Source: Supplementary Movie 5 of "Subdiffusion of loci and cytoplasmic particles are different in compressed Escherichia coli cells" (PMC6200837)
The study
The authors trap live Escherichia coli under a collapsible PDMS microfluidic valve, press on them, and track fluorescent chromosomal loci or cytoplasmic particles shortly after the pressure is applied, to probe the physical properties of the cell interior.

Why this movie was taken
It is the fluorescence recording of the particle strain under pressure, and the same spot was afterwards filmed in bright field at reduced pressure as a check on the cells. The strain is CJW4617 (derived from MG1655), induced with IPTG to make GFP-µNS particles, which appear as green spots; they vary in size, up to 200 nm in radius. Cells are under 10 psi compression and randomly oriented. Single panel. The first 5 frames have a bright-field image of the same area, taken before the fluorescence imaging, laid over them to show cell outlines; the rest are fluorescence only. 500 frames at 5 frames per second, 100 s in total; imaging typically began about 10 s after pressure was applied. No scale bar or clock.

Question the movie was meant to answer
How do the GFP-µNS particles behave in compressed cells over 100 s?

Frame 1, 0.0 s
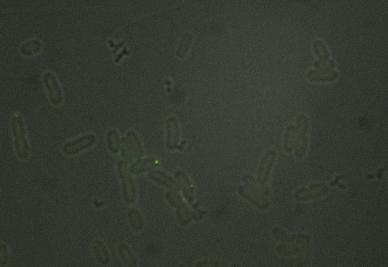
These are living E. coli, whose cytoplasm is densely packed with ribosomes, proteins and the nucleoid, held inside a stiff wall under turgor pressure. IPTG has induced GFP-µNS, a reovirus protein that assembles into compact particles with no known bacterial partners. Each particle therefore acts as a passive probe, moved by thermal collisions and by the stirring that metabolism adds. In other work on uncompressed E. coli, large particles of this kind were hindered and partly caged, and they moved less when metabolism was shut down. The experiment asks whether squeezing changes that mobility, perhaps by driving out water and crowding the cytoplasm, or by deforming the cell and narrowing the space around the nucleoid.

The cells are already under 10 psi, and most keep recognisable rod outlines, singly or in clumps, so the pressure has not visibly destroyed them. One cell in the central cluster carries a compact, bright particle at its pole, where large aggregates often sit because the nucleoid excludes them. Neighbouring cells hold fainter foci or diffuse signal, probably smaller particles or unassembled GFP-µNS, and many show no clear particle, so assembly is uneven between cells. The outlines predate the fluorescence, and one frame cannot reveal mobility or viability.

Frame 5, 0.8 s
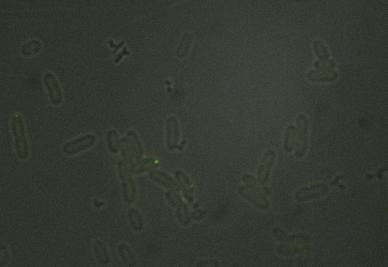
The bright GFP-µNS particle stays at its cell's pole through this first 0.8 s, with no displacement I can resolve, and the fainter foci in the neighbouring cells also hold their places. A particle this large should move little in so short a time even in an uncompressed cell, because the crowded cytoplasm resists it and the polar wall and nucleoid limit its space. This brief stillness therefore does not yet show that pressure has immobilised it; the test is whether it wanders over tens of seconds.

The weak diffuse signal in several central cells becomes fainter while the compact particle stays bright. Photobleaching of sparse free GFP-µNS, or of the cells' own flavin autofluorescence, is a likely cause, although video compression makes such faint signal unreliable. I see no evidence that particles are assembling or breaking up. The outlines come from one earlier image, so their constancy says nothing about cell shape now.

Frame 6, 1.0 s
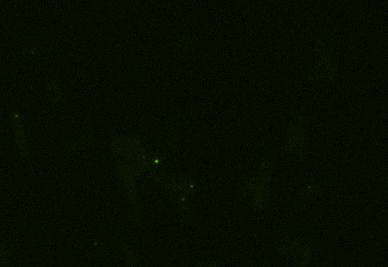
The cells have not changed in this 0.2 s. The bright-field overlay has ended, and the GFP-µNS signal alone shows more of what they contain. The brightest particle is still at its cell's pole, with no resolvable displacement, and at least six dimmer foci are now clear. Two, in cells at the left and lower left, lie at or near a pole. Those in the upper-left and right-hand cells lie along the side, judging from the earlier outlines, so the particles are not all polar. The dimmer foci probably contain fewer GFP-µNS molecules, since brightness in this system generally rises with particle size, though a position out of focus would also dim them. Smaller particles should be the more mobile probes.

Many cells without a distinct focus still glow faintly throughout, from unassembled GFP-µNS or autofluorescence. The dimming I attributed to bleaching at 0.8 s is therefore doubtful, because the overlay and compression could have hidden this weak signal.

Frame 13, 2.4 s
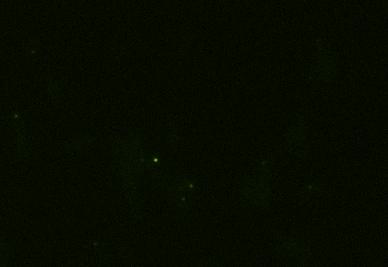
Some GFP-µNS particles are making small, independent movements, so the cytoplasm at 10 psi has not locked all of them in place. The bright polar particle shifts by about half its spot width, nearly all of it by 1.8 s. A much dimmer focus beside it moves about twice as far, in a clearly different direction, and a weak focus in a right-hand cell shifts about as far as the bright one. The left-hand polar particle and the foci in the upper-left, lower-left and central cells barely change position, so stage drift or a moving cell layer cannot explain these shifts. The larger excursion of the dimmer focus fits a smaller probe slipping more easily through crowded cytoplasm, though it is close to background and its position is uncertain. Thermal jostling could produce steps this small, so they do not show active metabolism.

The whole-cell glow fades progressively while the foci persist, which makes bleaching of unassembled GFP-µNS or autofluorescence more likely than I allowed at 1.0 s. Compression of the video may exaggerate this loss. As the glow fades in the right-hand cell, its weak focus becomes easier to see; this need not be new assembly.

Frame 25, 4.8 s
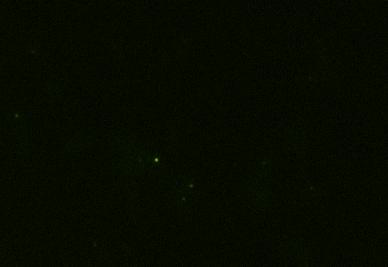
Under pressure, the cells let a few GFP-µNS particles shift while most stay confined near where they were. The dim focus beside the bright polar particle has drifted farther away from it, mostly after 3.6 s, while the bright particle moves hardly at all. A focus in a far-right cell hovers within about its own spot width, then takes its largest step after 4.4 s. Both shifts come from weak signals, so later frames must show whether they last. Neighbouring foci hold still, which argues against drift. This mixture is probably crowded cytoplasm hindering particles unequally, by size or local confinement, but without an uncompressed control I cannot assign it to pressure.

The whole-cell glow has fallen to roughly half of its level at 1.0 s, yet most particles, dim ones included, keep nearly all their brightness. Free GFP-µNS or autofluorescent flavins therefore probably bleach first, and the particles neither lose material visibly nor break up. The far-right focus does dim as it shifts, perhaps because it also moves slightly out of focus.

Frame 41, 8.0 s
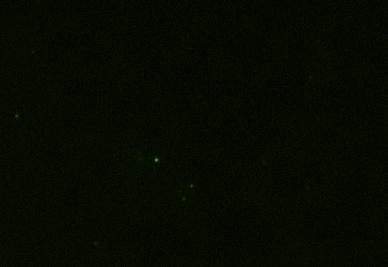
The cells now show their particles split between confined and locally roaming. The brightest GFP-µNS particle stays at its pole within measurement error, as do the left-hand polar particle and two foci in the central cells. A weaker focus in a far-right cell moves about one spot width: it shifts one way by 5.4 s, partly returns, then creeps back in the first direction through 8.0 s. Its neighbours move less and differently, so the motion belongs to the particle. Reversals like these suit random motion in a crowded, hindering cytoplasm better than steady transport or flow, though the weak signal limits the precision.

The dim focus beside the bright particle wanders back and forth and ends near its 4.8 s position. The drift I described then was therefore probably part of a confined fluctuation, not sustained escape.

Another right-hand focus jostles by about half a spot width while its brightness flickers, and the faint upper-right foci flicker near the detection limit without any lasting loss. These particles therefore probably persist, with small changes in focus and a weak signal making them seem to come and go.

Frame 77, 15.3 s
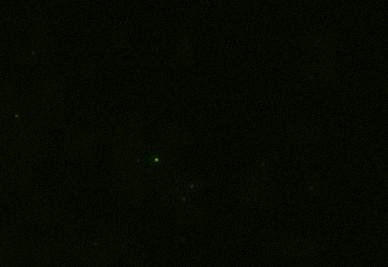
The same split persists over about 7 s: most GFP-µNS particles stay confined while one cell's probe keeps exploring. The far-right focus shifts by about one and a half spot widths, mostly between 9.2 and 12.9 s, then slips back slightly. A few steps in one direction can arise by chance in a random walk, so this does not require directed transport, but it does show that cytoplasm under 10 psi still allows local rearrangement. The brightest polar particle, the left-hand polar particle and the central pair barely move, so the cells themselves are not sliding.

The dim focus beside the bright particle moves sideways, nearer, then slightly farther away, again by small amounts, supporting confinement. The cage could be dense cytoplasm, the nucleoid or the wall; these positions alone cannot separate them.

The upper-right foci come and go in single frames but hold their places and average brightness, so those particles are caged too, although they are dim and probably small. Low brightness therefore does not by itself make a particle mobile. Several others dim gradually in place, probably through bleaching.

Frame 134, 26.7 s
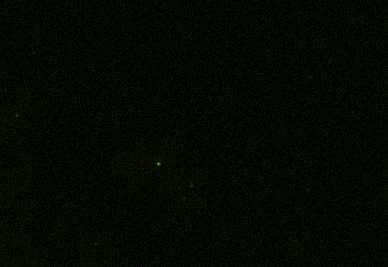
The brightest GFP-µNS particle, nearly still for 15 s, has now shifted by about one and a half spot widths, nearly half a cell width. It creeps slightly before 19.1 s, makes most of the move by 22.9 s, then slows and settles in its new position. The left-hand polar particle stays put and the central pair moves much less, so stage drift cannot explain it. The neighbouring crowders probably rearranged and let the particle slip from one local cage into another, as happens in dense, glass-like cytoplasm. A small pivot of that one cell could look the same, because no live outline is available. The brightest particle, probably one of the largest, is thus not the least mobile.

The far-right focus jumps by nearly two spot widths within about a second near 16.5 s, back across the ground it covered earlier, then wanders on its new side. This cell's interior therefore remains locally fluid. The dim focus beside the bright particle weakens but remains faintly visible near its place, and the frames show no fusion.

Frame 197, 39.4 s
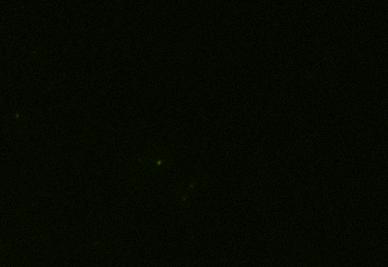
The brightest GFP-µNS particle now rattles around its new site instead of returning to its old one. It moves slightly farther out by about 29 s, falls back by over half a spot width by 32 s, swings out again near 36 s and falls back once more, ending about half a spot width from its 26.7 s position. Reversals of this size fit a particle loosely caged by crowded cytoplasm after its slip, though rocking of that cell remains possible. The left-hand polar particle and the central pair hold their places closely, so confinement in those cells has now lasted almost 40 s.

Two right-hand cells let their weaker particles move. The far-right particle crosses back by more than one spot width by about 36 s and then lingers there. The focus in the neighbouring right-hand cell, which had stayed local, shifts by about one spot width. Their cytoplasm therefore still yields locally, although both are faint enough to vanish in single frames.

Most particles dim in place, and the brightest also looks slightly broader. Bleaching is likely, and a small loss of focus probably adds to it; neither indicates disassembly.

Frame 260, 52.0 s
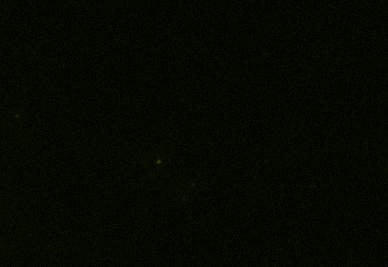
The brightest GFP-µNS particle is creeping back toward the site it left near 20 s, so its new position is not a permanent cage. It holds until about 45 s, then moves back by nearly half a spot width by 52.0 s; together with its earlier backward steps, it has now undone roughly half of its outward shift. A probe roaming a small polar space through crowded cytoplasm would behave this way, although slow rocking of the cell could look the same.

The upper particle of the central pair moves about half a spot width farther from its partner near 44 s. The left-hand polar particle holds still, so drift does not explain this, but the signal is too weak to call it an escape.

The far-right particle, which roamed earlier, now stays within a fraction of a spot width, as if it had been caught in a local cage. The focus in the neighbouring right-hand cell does the opposite, moving on by about another spot width by 47 s and then partly back. Individual particles thus switch between confinement and local roaming while the pressure stays on. Both are seen only intermittently in single frames.

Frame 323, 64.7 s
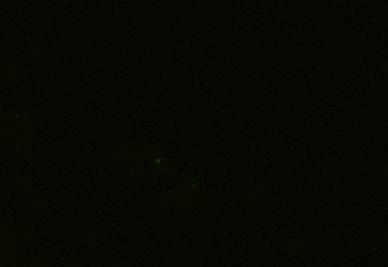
The brightest GFP-µNS particle completes most of its return, so the cytoplasm at the pole lets it travel out and back within a small region. It steps by about a third of its spot width by 54.2 s and reaches a point less than a spot width from its early site, holds there until about 61 s, then starts outward again. This weakens the idea of a one-way escape into a new cage and fits slow roaming in a confined polar space. A cell that pivoted once and stopped would not come back, though a rocking cell could.

The upper particle of the central pair shifts by about half a spot width around 60 s, slightly toward its partner. The creep away at 52.0 s was therefore probably part of a confined fluctuation. The left-hand polar particle stays put, so drift is unlikely. In the right-hand cells, the far-right particle stays caged while its neighbour wanders back by about a spot width, both near the detection limit.

The particles dim, and the brightest and the central pair also broaden. Loss of focus is therefore adding to bleaching, and the broadening should not be read as disassembly.

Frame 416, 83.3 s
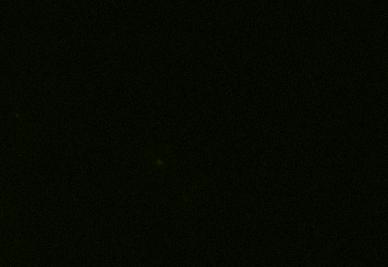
The brightest GFP-µNS particle makes a second outward excursion, so confinement at this pole still leaves room for repeated movement. It goes outward by 68 s, partly returns by about 71 s, then swings out again and by 75 s lies more than a spot width from its 64.7 s position, close to the site of its first slip. It lingers on that side through 83.3 s. Revisiting the same ground fits a probe roaming a bounded polar space better than successive escapes, although rocking of the cell cannot be excluded.

The left-hand polar particle holds its place, now for over 80 s, which argues against stage drift. The pole's wall and the nucleoid may confine it as much as the crowded cytoplasm does.

All particles lose contrast together, and the brightest spreads to nearly twice its early width, so the cells have gone out of focus, on top of bleaching. The central pair drops to doubtful flickers for the same reason. Positions are less certain here, and this interval cannot show how mobility varies between cells, or whether pressure causes the confinement.

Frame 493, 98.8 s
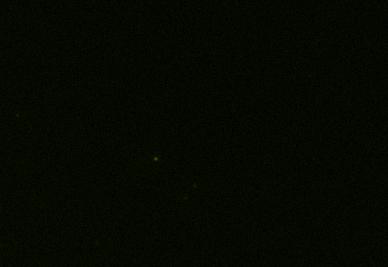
The brightest GFP-µNS particle crosses back over its polar region, travelling nearly two spot widths from its 83.3 s position and ending close to where it began the movie. Part of the move, up to about 89 s, coincides with the cells coming back into focus, but the particle keeps going in roughly the same direction between 91 and 97 s, when its image is sharp. The left-hand polar particle and the central pair move by no more than a small fraction of a spot width meanwhile, so stage drift does not explain it. The cytoplasm under 10 psi therefore still lets this probe move out and back within a bounded space, although rocking of this one cell remains possible.

Nearly all the particles brighten and sharpen together between about 86 and 91 s, roughly two- to threefold in the clearest cases. Bleached GFP would not recover in unison, and new assembly would not happen in every cell at once, so they had been out of focus and are still intact. The central pair and the far-right particle reappear at or near their last sites.

Over almost 100 s, the trackable particles range from tightly confined to locally roaming. Without an uncompressed control, the movie cannot show how much pressure causes this hindrance.

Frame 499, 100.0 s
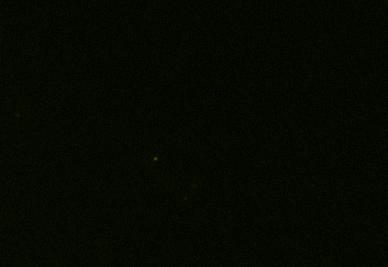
The compressed cells show no resolvable particle movement in this final 1.2 s. The brightest GFP-µNS particle stays within error of the position it has just reached, and the left-hand polar particle and the central pair also hold their sites. This pause is too brief to establish caging: particles this large also looked still over the first second of the movie.

The upper particle of the central pair dims without moving or visibly spreading, a change no larger than its earlier flicker, so it gives no evidence of disassembly.

The movie ends with most trackable particles near their starting sites. The brightest is among them, within about half a spot width, after two excursions outward and back, while the far-right particle and the upper particle of the central pair end about one spot width away. Cytoplasm under 10 psi therefore probably hinders large probes without freezing them all, though rocking of the brightest particle's cell remains possible. Separating pressure from ordinary crowding would need uncompressed cells, and the later bright-field check bears on whether these cells stayed intact.

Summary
The *E. coli* cytoplasm is a crowded fluid around a nucleoid, enclosed by a wall, and GFP-µNS particles act as probes that crowders and boundaries hinder. At 0.0 s, already under 10 psi, most cells keep rod outlines, and the brightest particle sits at its cell's pole. By 5 s the whole-cell glow has fallen to about half while the foci persist. The left-hand polar particle and several dim foci at the upper right, upper left and lower left stay at their sites throughout. The brightest particle moves out by about one and a half spot widths near 20 s, drifts most of the way back by about 60 s, goes out again by 75 s, and returns after 86 s. The far-right particle roams by up to about two spot widths, including a jump near 16.5 s, then stays put from about 36 s. The focus in the neighbouring right-hand cell starts to roam between 30 and 60 s.

All the particles dim, partly through bleaching. They also go out of focus, most clearly from about 65 to 86 s, and sharpen together by about 91 s, so their fading does not mean loss. A slow drift of about half a spot width runs through the movie and is much smaller than these moves.

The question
Partly answered. Over 100 s under 10 psi, trackable GFP-µNS particles stay within about two spot widths of where they started, and none travels along the length of its cell. Mobility is uneven and can change in a single particle: the left-hand polar particle barely moves (2.4 and 100.0 s), the brightest goes out and back twice (26.7, 60, 75 and 98.8 s), and the far-right particle roams and then stops. The cytoplasm therefore probably hinders the particles strongly without freezing all of them. In the later bright-field recording at about 5 psi, many cells grow and divide, including the far-right cell, the left-hand cell and cells in the central cluster, so the compression did not kill most of them. With no uncompressed control, few particles and no live outlines, the movie cannot show whether pressure causes the hindrance.

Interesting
1. The brightest particle moves back and forth mostly across its cell, along the polar cap, over roughly half the cell's width, rather than inward. The nucleoid may close off the inward path: in uncompressed *E. coli*, protein aggregates are confined along the cell's length to about the nucleoid-free pole (PMC3636022). The cell lies at much the same angle in the bright-field image taken afterwards, so a lasting pivot is unlikely, but rocking during the movie is not excluded. Confidence is moderate. Label the nucleoid and membrane, track the particle relative to both, and repeat after nucleoid compaction or in DNA-free cells.

2. Brightness does not predict mobility: the brightest particle roams while several of the dimmest hold still, and other dim ones roam. Local crowding, trapping or metabolic state may matter as well as size. Confidence is moderate for the difference and low for its cause. Calibrate particle size and track many particles per cell, with and without energy depletion and pressure.

3. The whole-cell glow halves in about 5 s and falls to roughly a quarter to two-fifths by 20 to 25 s, while most particles keep nearly all their brightness over the first 5 s. Unassembled GFP-µNS or flavins may bleach first, with little exchange into particles, although video compression exaggerates faint losses. Confidence is low to moderate. Image uninduced cells from raw data, and bleach single particles to measure recovery.

